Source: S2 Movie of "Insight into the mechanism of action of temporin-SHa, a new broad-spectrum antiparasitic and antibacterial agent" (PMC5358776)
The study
The authors examine temporin-SHa (SHa), a 13-residue frog-skin peptide, and designed analogs of it. They test these on bacteria, yeasts, Leishmania and Trypanosoma, and ask how the peptides act on the cells.

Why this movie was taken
It accompanies the tests of SHa on trypanosomes, meaning Trypanosoma brucei gambiense (procyclic form) and T. cruzi (epimastigote form), both cultured insect-stage forms. The caption does not say which of the two is filmed. The view is a single panel of many parasites in what looks like transmitted light, with no fluorescent marker described. A printed label gives the density, 5 x 10^7 cells/mL. The peptide is SHa, the unmodified parent; its dose and the moment of addition are not given in the caption or text. Frame interval, total time and scale are not stated. Text overlays and overall dimming of the picture may come from video editing.

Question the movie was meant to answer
Do the shape, movement or number of the trypanosomes change in the presence of SHa, and if so, how and when?

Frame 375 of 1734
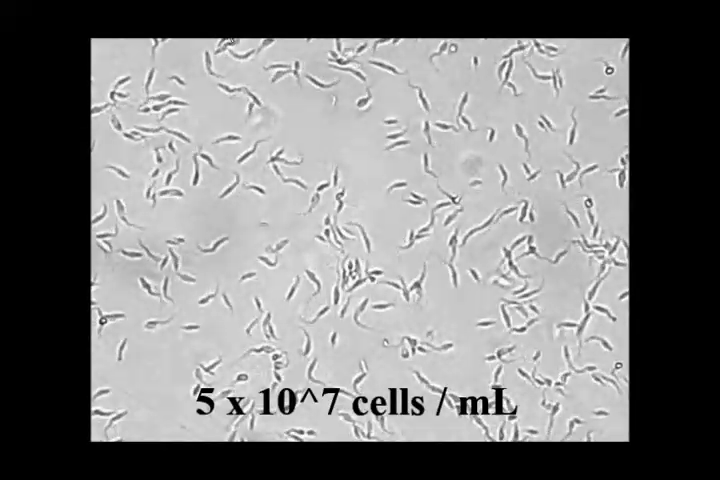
These are Trypanosoma cruzi epimastigotes, the insect-gut form, shown first as a no-peptide negative control; the movie's own opening cards give both the species and the condition. Each cell is driven by one flagellum. In trypanosomes generally, a corset of microtubules beneath the plasma membrane holds the body in a spindle shape. In epimastigotes the flagellum arises near the central nucleus and its free end extends in front (PMC4252066), and the beating flagellum pulls the cell along its long axis (PMC4636178). Both shape and swimming depend on an intact membrane that keeps ion gradients, water balance and ATP in place. SHa is a short amphipathic peptide, reported to kill Leishmania, a related parasite, mainly by permeabilising the membrane (PMC7055270). The experiment therefore asks whether T. cruzi exposed to it stops beating, swells, rounds up or lyses.

Here most cells keep the slender, tapered form of an intact corset, many bent or sinuous, and some show a thin flagellum running beyond the body. The parasites are crowded, as the stated density implies, and many touch in short chains or small clusters; whether they adhere or merely overlap is unclear. A few are compact and ring-like, possibly rounded, damaged or seen end-on. The untreated population thus looks largely intact, but a single frame cannot show whether the flagella are beating.

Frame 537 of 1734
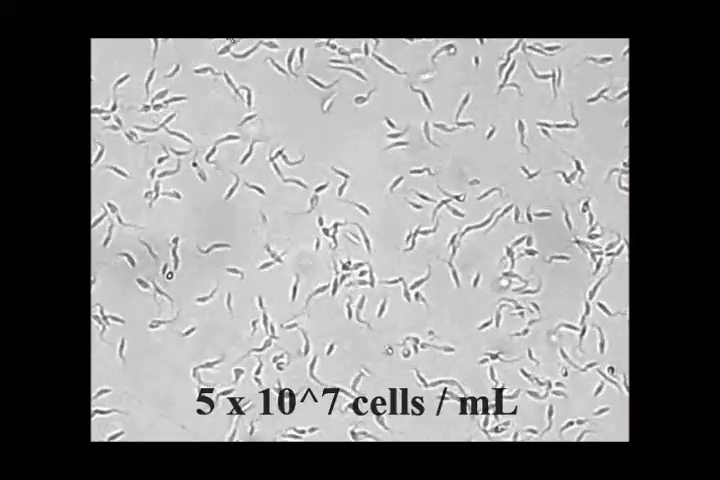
The control trypanosomes are alive and motile, so without SHa at least part of the population has working flagella and the ATP to drive them. Cells bend, pivot and change place independently of their neighbours. In the central cluster, bodies rearrange and some at its edge reorient or leave, while nearby cells and the long chain barely shift. That mixture argues against simple drift in the fluid. T. cruzi epimastigotes are known to attach to surfaces by the anterior tip of the flagellum (PMC10032539), so the stationary cells may be stuck to the glass or held by contacts with others, and staying in place need not mean paralysis. Individual flagellar strokes are not resolved.

The compact rings mostly appear and vanish between moments, and a small refractile body beside one clump alternates between ring and rod. Many rings are therefore probably cells turning end-on, which weakens my earlier suggestion of damage. Spindle shapes persist, with no clear swelling, lysis or loss of cells, which sets the untreated standard for shape and number.

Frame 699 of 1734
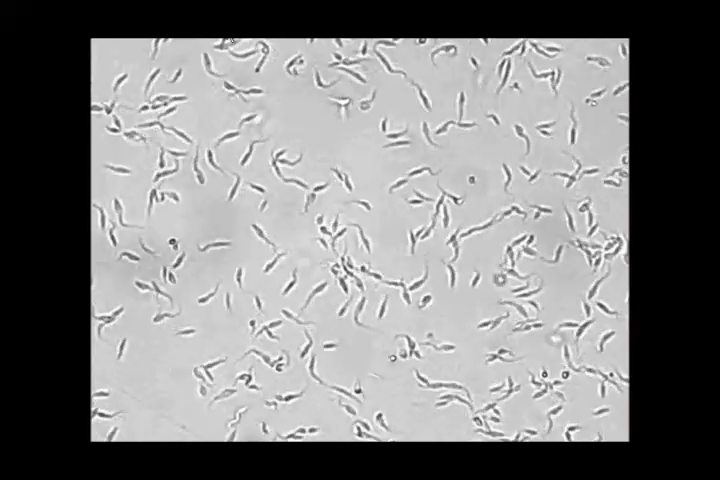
The untreated trypanosomes keep spending ATP on movement. The central cluster has reorganised from an open, box-like arrangement into a tighter spray of bodies radiating from a shared region, while cells a few body lengths away hold their positions. This local reshuffling fits flagella pulling against contacts or entanglement. Trypanosomatids in culture can form rosettes joined at one pole, but cell polarity is not resolved here, so that reading is only possible.

At the end of the neighbouring chain, one cell passes from tapered to ring-like to a compact oval, probably by curling or tilting. Most other rings are again transient. The small refractile body I described as alternating between ring and rod stays round throughout this interval, so it may be a rounded cell or fragment. Spindle forms and cell density are otherwise maintained: about 70% of cells stay more than three times as long as wide. The membrane and corset thus appear functional in most cells of this no-peptide culture.

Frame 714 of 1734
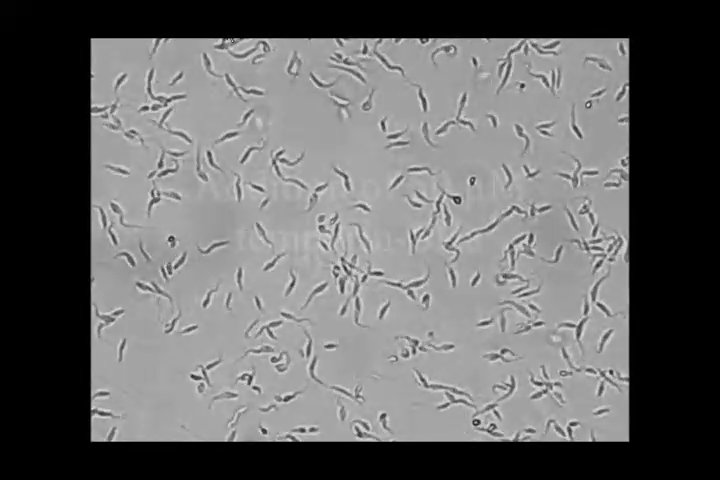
The trypanosomes remain motile and spindle-shaped as the no-peptide control nears its end. A caption is fading in that appears to announce the addition of temporin-SHa. The movement and clustering seen so far therefore belong to the culture itself, not to an early response to the peptide. The darkening comes with the caption and is a video fade, so it says nothing about cell density or lysis.

Individual cells still change posture quickly. One compact, round cell beside a small cluster opens into a curved and then a slender rod, while a cell in a nearby trio becomes ring-like and then returns to a spindle. Such reversibility fits tilting or curling driven by the flagellum, with the corset intact, rather than osmotic swelling. Another parasite swings from lying crosswise to nearly upright while staying next to its neighbours, as if pivoting about a contact. Most others barely move, so limited displacement was already present and cannot later be taken alone as peptide-induced paralysis.

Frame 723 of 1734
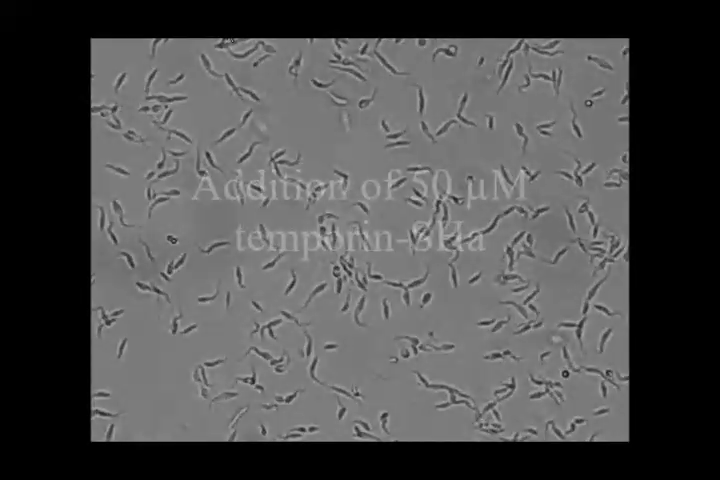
The parasites are still motile in the no-peptide control; the caption now gives the dose that follows, "Addition of 50 µM temporin-SHa", but it overlies untreated cells. The same clusters and chains keep their places, so this is the untreated behaviour against which the response can be judged.

Flagella presumably power the local movements. Two nearly parallel spindles swing apart, an upright cell tilts beside its neighbour, and a ring-like cell at the tip of a strand flattens into a tapered form. Another, near the lower chain, flickers between pale and dark ring, as expected of a cell tilting through focus rather than swelling.

At the stated density, 50 µM amounts to roughly 6 × 10^8 peptide molecules per parasite. If SHa permeabilises these membranes, supply should not be limiting, so any collapse could be quick and widespread. The informative contrast will be whether this pivoting stops.

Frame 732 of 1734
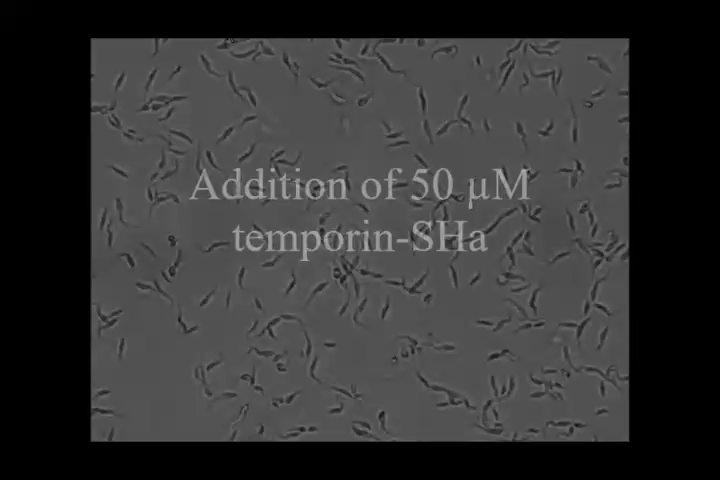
The untreated trypanosomes are still generating force. One solitary cell starts with its body lying crosswise and its thin end curled up. It then straightens and swings to an oblique spindle without leaving its spot. Dynein-driven bending of the flagellum probably flexes the body, and the elastic microtubule corset lets it spring back. Near the lower chain, a branching strand opens within a few frames into separate, nearly upright spindles, so at least those contacts are loose and reversible rather than firm adhesion.

Two dark rings, one beside the lower chain and one near the upper edge of the group, lose their round outline, again favouring tilt over swelling. A two-lobed refractile body turns and becomes a ring with a tapered stalk, as it and a slender spindle have both appeared at that spot earlier in this control. It is therefore probably a single parasite seen nearly end-on, anchored or pivoting there, rather than a pair of rounded cells. Neighbouring clusters keep their places.

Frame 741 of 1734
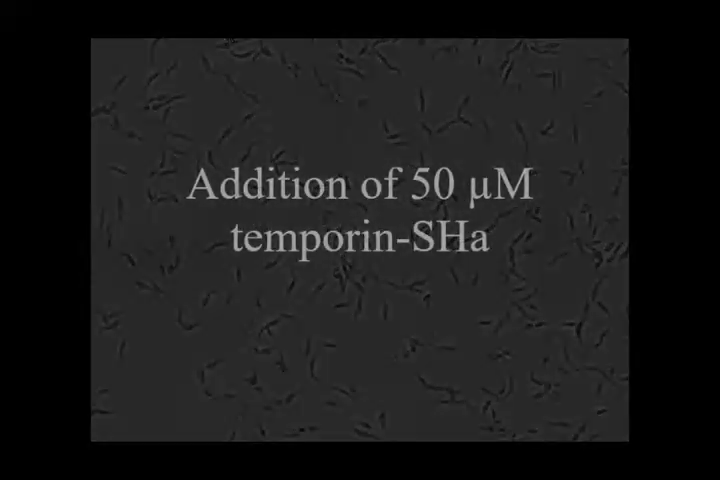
The parasites stay motile to the end of this no-peptide sequence. In a V-shaped pair below the lone spindles, the two cells fold into a compact triangle and then reopen into a shallow curve. A crossed group nearby briefly lies almost parallel before crossing again. One tapered cell draws its long, curved thin end, probably the free flagellum, into line with its body. Flagellar bending against an elastic corset would explain such quick, reversible changes, and the cells keep their places throughout.

The refractile body that looked two-lobed again shows a rounded end with a tapered body behind it, as expected of one living cell tilting about a contact. Thin ends and faint cells drop out as the picture fades, which should not be read as lysis or flagellar loss. If the film resumes after a cut, the time since addition will be unknown, and the fair comparison will be the proportion of cells moving and spindle-shaped, not the fate of individual cells.

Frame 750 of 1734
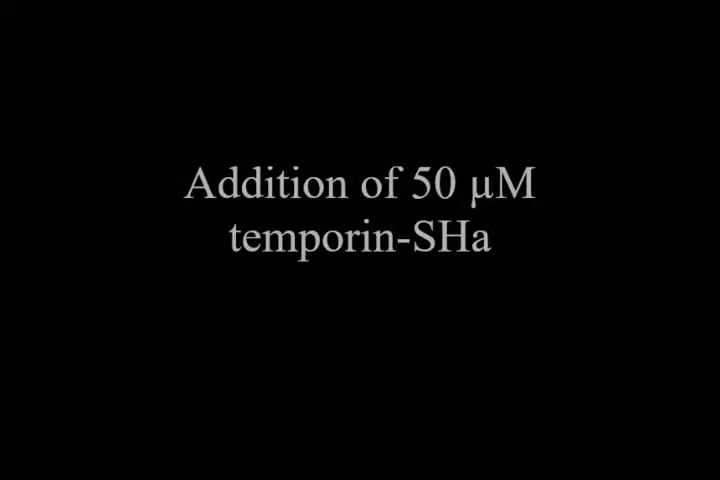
The parasites can no longer be followed, because the film fades fully to the title card. When last discernible, the spindle-shaped cells still held the same chains and clusters, so the baseline ends with no visible swelling, lysis or dispersal. Their disappearance is an edit, not cell death.

The card probably stands in for the peptide being added and mixed, which this movie does not show. That gap matters biologically. In other microbes, cationic amphipathic peptides can bind anionic membrane surfaces and permeabilise them within seconds to minutes, so SHa's first contact with these trypanosomes, and perhaps the first loss of ion gradients and flagellar beating, could happen unseen. Mixing alone could also break the loose contacts between cells and bring other cells into view. When the culture reappears, a changed arrangement or local density would therefore be weak evidence of peptide action; widespread loss of bending or of the spindle shape would be stronger.

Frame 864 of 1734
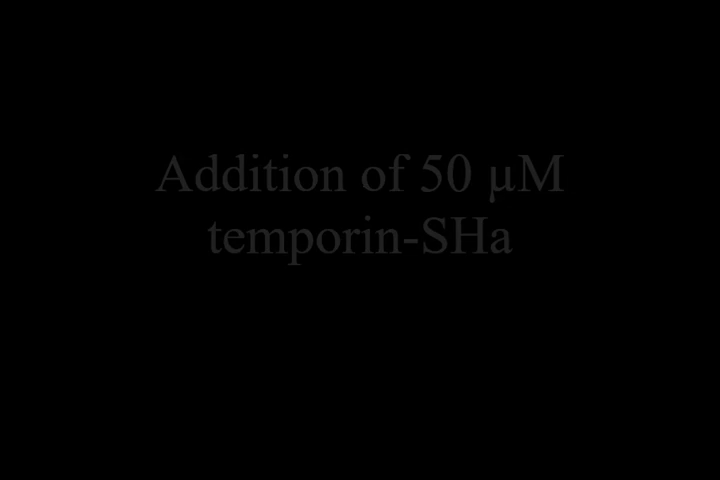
The trypanosomes stay out of view throughout, so their response to SHa cannot be read here: only the title card is shown, now fading out, and its duration says nothing about how long the peptide has acted. The last observed state of the culture remains the motile, spindle-shaped baseline.

When the parasites reappear, the way they have changed could help separate possible mechanisms. If SHa has opened their membranes widely, ions and ATP would be expected to leak, and bending should cease across most cells; water entry might then swell them, although the microtubule corset could keep dead cells slender. Motionless spindles would therefore not mean intact membranes. A slower or partial effect would probably leave a mixture of beating and still cells. With no peptide-free sample put through the same addition and mixing visible so far, handling also remains a possible cause of modest changes.

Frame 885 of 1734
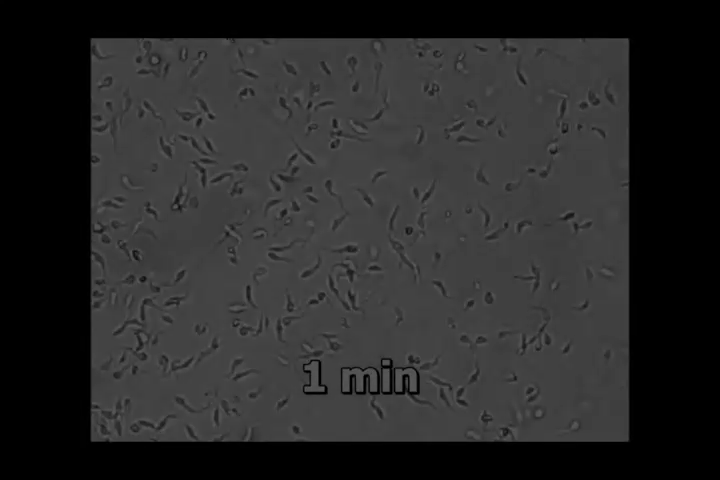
About one minute into exposure, if the "1 min" label counts from SHa addition, the trypanosomes are not lysed but as a group are already shorter and broader than the no-peptide control. Only about 40% are more than three times as long as wide, against about 70% in the control, and the typical body is roughly 30% shorter. The label gives the time since addition that I had expected to be missing. Many cells still have tapered bodies, and several keep a long thin end that is probably the free flagellum, so the corset still holds its shape in these. A permeabilised cell could keep that form too, and this single view cannot show whether flagella are beating.

Compact, ring-like or tadpole-shaped parasites, with a broad body and thin tail, make up the difference. Some may be tilted cells, as in the control, but a shift across the whole field suggests that rounding has begun. Mixing, or cells not yet settled flat, could contribute, because this is a new field. Pale, blurred cells probably lie at other depths rather than being emptied ghosts.

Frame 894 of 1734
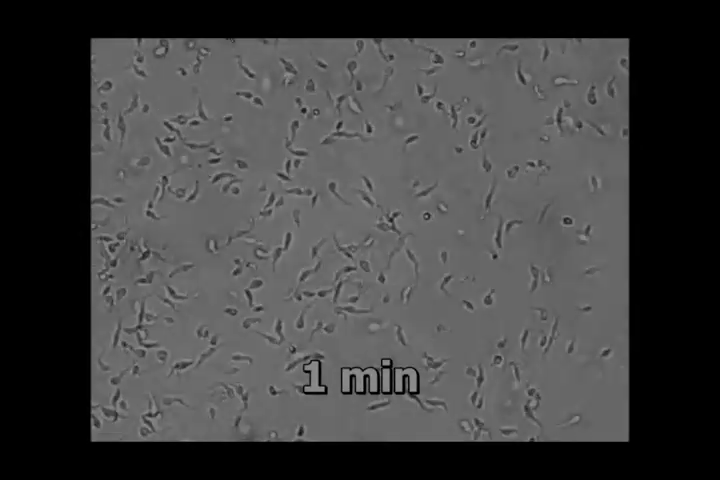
At the 1 min label, many trypanosomes are still moving, so SHa has not yet stopped flagellar beating across the population. At the pace of the time labels these few frames span about 15 s. In that time, clusters in the crowded region come apart and re-form, and spindles turn up in gaps that were empty, while some immediate neighbours stay put. The moving, reshaping cells must still hold enough ATP and ion balance to drive their flagella, so their membranes are probably not widely breached.

The greater displacement than in the control is not evidence of agitation, because the treated sequence is time-lapsed. Out-of-focus cells also show a partly shared drift that is absent from the control, so fluid carries some of the arrivals; bending and regrouping of cells in focus is the better sign of beating.

A minority hold position, including two tadpole-shaped cells, broad at one end with a thin tail, that barely change. Unlike the transient rings, their persistent outline is less easily explained by tilting. They could be early peptide-damaged cells, but stuck or already unhealthy cells would look the same. No cell visibly lyses.

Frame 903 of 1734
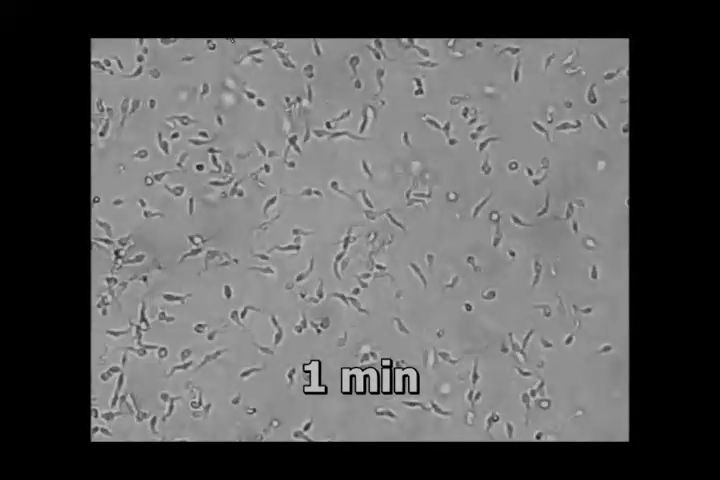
About a minute into exposure, the trypanosomes still move under their own power, so most cells must retain enough ATP and ion balance to drive their flagella. In the crowded region, a group of curled and slender cells opens and is replaced by a different set of spindles, while a loosely joined pair above it hardly moves. At the pace of the labels this takes about 15 s, so it shows turnover of cells rather than unusually fast swimming, and mobile or drifting parasites pass beside ones that are anchored or inactive. Faint, angular bodies come and go too quickly to be read as ghosts, and are more likely cells moving through focus.

Some broad-bodied, tailed cells persist among them. One holds its place with a rounded end while its thin tail shifts angle, and another, lone cell goes from upright and tailed to curled. Rounding, if that is what it is, therefore need not mean paralysis, although neighbours could also nudge a passive tail. Such cells do not clearly become more common over so short a span. SHa may already be bound to membranes, but complete energy collapse remains unlikely; the brightening is a video fade-in.

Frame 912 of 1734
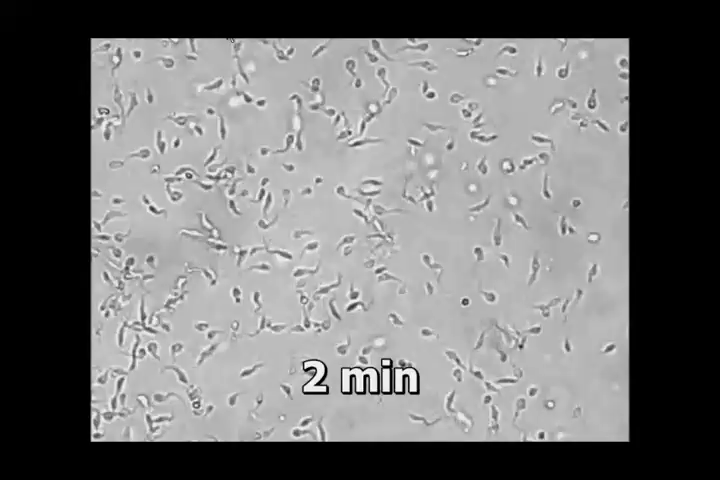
Between the 1 and 2 min labels, most trypanosomes keep moving, so their flagella still have ATP and SHa has not broadly collapsed the membranes. In the crowded region, a knot of curled cells loosens, spreads into a spray of spindles and then links with neighbours, while a loose strand assembles nearby from newly arrived cells.

Many cells keep their places across the label change, so this is one field, filmed in time-lapse. At the pace of the labels, these frames span about 15 s rather than a fraction of a second, so displacement here cannot be compared frame for frame with the control.

A second group is static: several broad-bodied, tailed parasites hold both place and outline, and two adjacent round cells stay round, one of them now showing a tail. Tilt explains such persistence poorly. Rounding of the body with the flagellum still attached is plausible, perhaps as SHa makes the membrane leaky in some cells. About a third of cells are still more than three times as long as wide, roughly half the control share, but no cell clearly lyses.

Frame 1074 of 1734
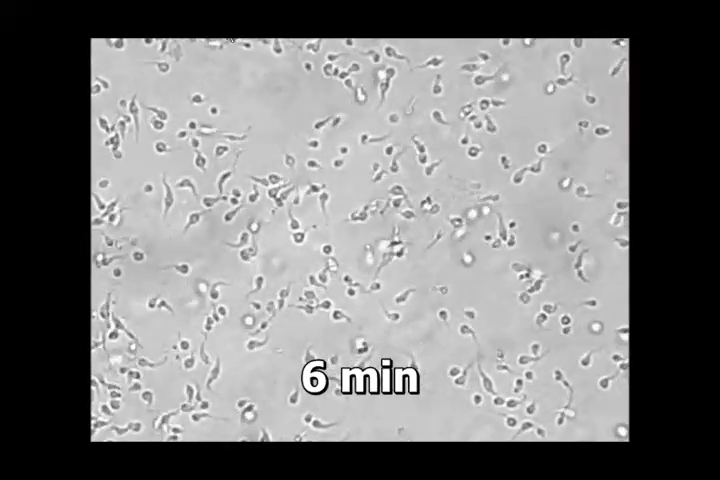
SHa-exposed trypanosomes are now losing motility as well as shape. Rounding, already evident at 1–2 min, deepens: cells more than three times as long as wide fall from about 36% at 2 min to 21% at 6 min, while compact bodies rise from about a quarter to nearly 40%. By 4 min tadpole-shaped and round bodies are common, and by 6 min they prevail, many keeping a thin tail that is probably the flagellum. From 2 to 3 min crowded groups still rearrange completely within seconds. From 4–5 min many cells hold almost the same place and posture, and by 6 min the field resembles itself 5 s later about twice as strongly as at 2 min; some neighbours still move.

This gradual spread, with rounding appearing while many cells still swim, fits progressive membrane leakage and energy loss better than instant lysis. Swelling is less clear: rounded bodies do not cover more area than spindles, so the corset may simply let the cell shorten at similar volume. Calcium-driven microtubule loss or stress rounding could look similar, and the short no-peptide clip is not matched for time.

Faint granular patches may be remnants of burst cells, but no lysis is caught and cell number has not clearly fallen.

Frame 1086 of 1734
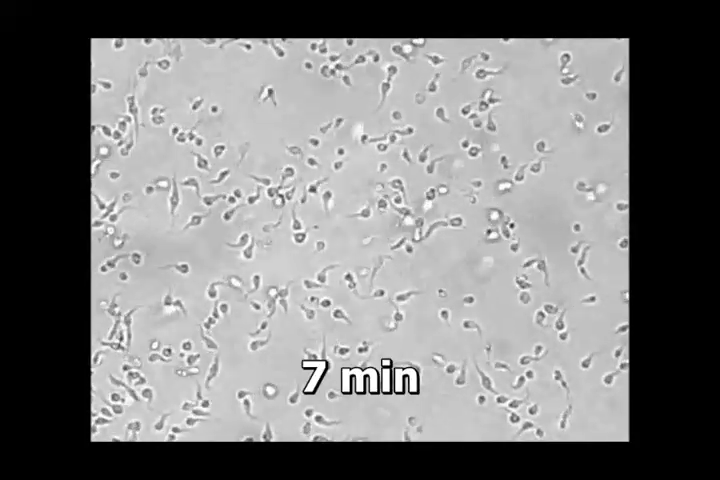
Across the change from the 6 to the 7 min label, about 20 s, the trypanosomes separate more clearly into a stalled majority and a still-mobile minority, as expected if SHa disables cells at different times. Many tadpole-shaped parasites keep both place and tail angle, including a lone tailed cell and a stacked pair, and so do some spindles. Their flagella have probably lost the ATP or ion balance needed to beat, although these cells could be stuck to the glass and beating too finely to resolve.

One sinuous cell below a short chain goes from a curved, slender body to a straighter spindle and then a broad wedge while pivoting there. Changes this quick fit bending or tilting by a cell that still has some flagellar force, rather than a corset giving way. Crowded clusters still rearrange. The bright, out-of-focus bodies mostly travel in one shared direction, so they are probably suspended cells carried by a slow flow rather than swimmers.

A granular patch above the centre is no longer there, so my reading of such patches as burst cells is weaker. No lysis or clear cell loss is visible.

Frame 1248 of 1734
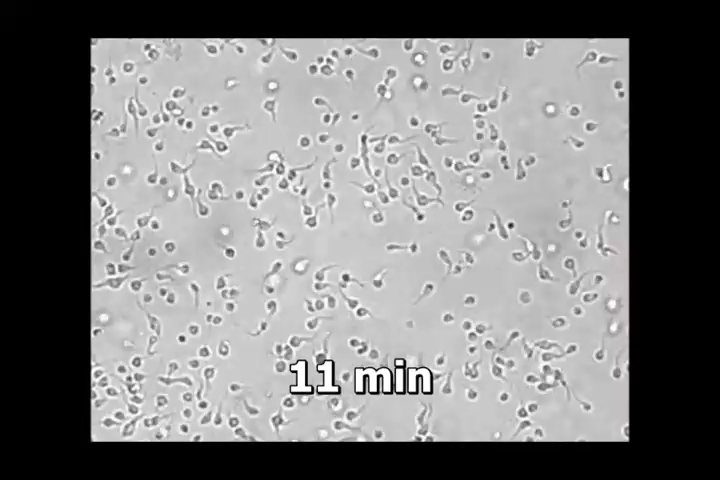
Loss of motility and loss of spindle shape have both spread between 7 and 11 min, so SHa exposure now leaves mostly stalled, rounded or tadpole-shaped trypanosomes. In the sparse central area, a comma-shaped cell and its tailed neighbours barely move from 8 min onward. Just beside them, a longer cell compacts by 8 min into a dark, round body with a thin tail, then stays put. Its corset has probably yielded while the flagellum remained attached; the tail's small shifts could be weak beating or passive motion.

Other parasites still turn up among these fixed cells, including a tailed cell and a round one that stay side by side from 10 min. More cells are now in focus, and the out-of-focus ones are mostly compact discs, which suggests that immobilised cells are sinking onto the glass. The lack of visible mass lysis, with tails persisting, still fits progressive leakage or energy failure rather than bursting, though membrane permeability itself is not shown.

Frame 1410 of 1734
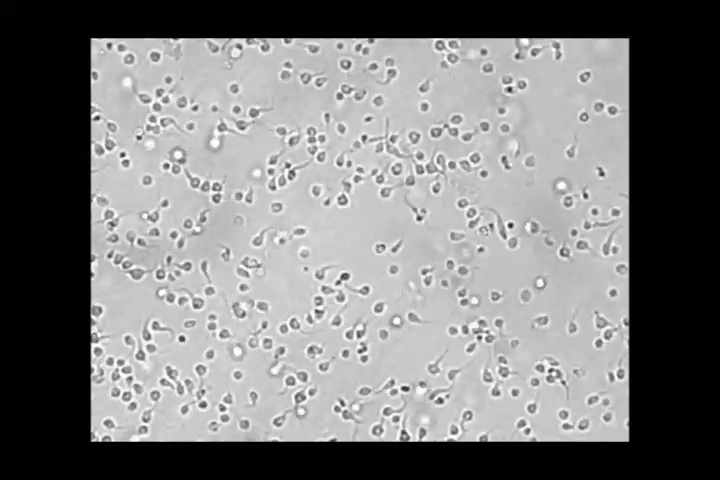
Rounding now dominates the SHa-exposed trypanosomes. Compact bodies make up about half of the population at 11 min, nearly 60% at 14 min and slightly more in the view that follows, while elongated cells dwindle to about 5%, so the corset no longer holds most bodies in shape. Many discs show no tail. The 15 min label dissolves into an undated later view, but the change across that join is small, so rounding was largely complete by 14 min.

Until 14 min a minority still moved: a rod-shaped cell with a round partner pivoted in place, and other cells came and went around them, some of them carried by the flow. A curved cell and a long spindle persist across the cut, which shows it is the same field and that cells respond unevenly. A dark, round cell beside the curved one no longer shows its tail. Missing flagella could be wrapped around the body, shed or out of focus.

Several discs are unusually pale. One has stayed put since 11 min, perhaps a cell that has leaked its contents without fragmenting. The number of cells in focus has risen by nearly a fifth since 11 min, as settling would cause, so leakage or energy failure still fits better than mass bursting.

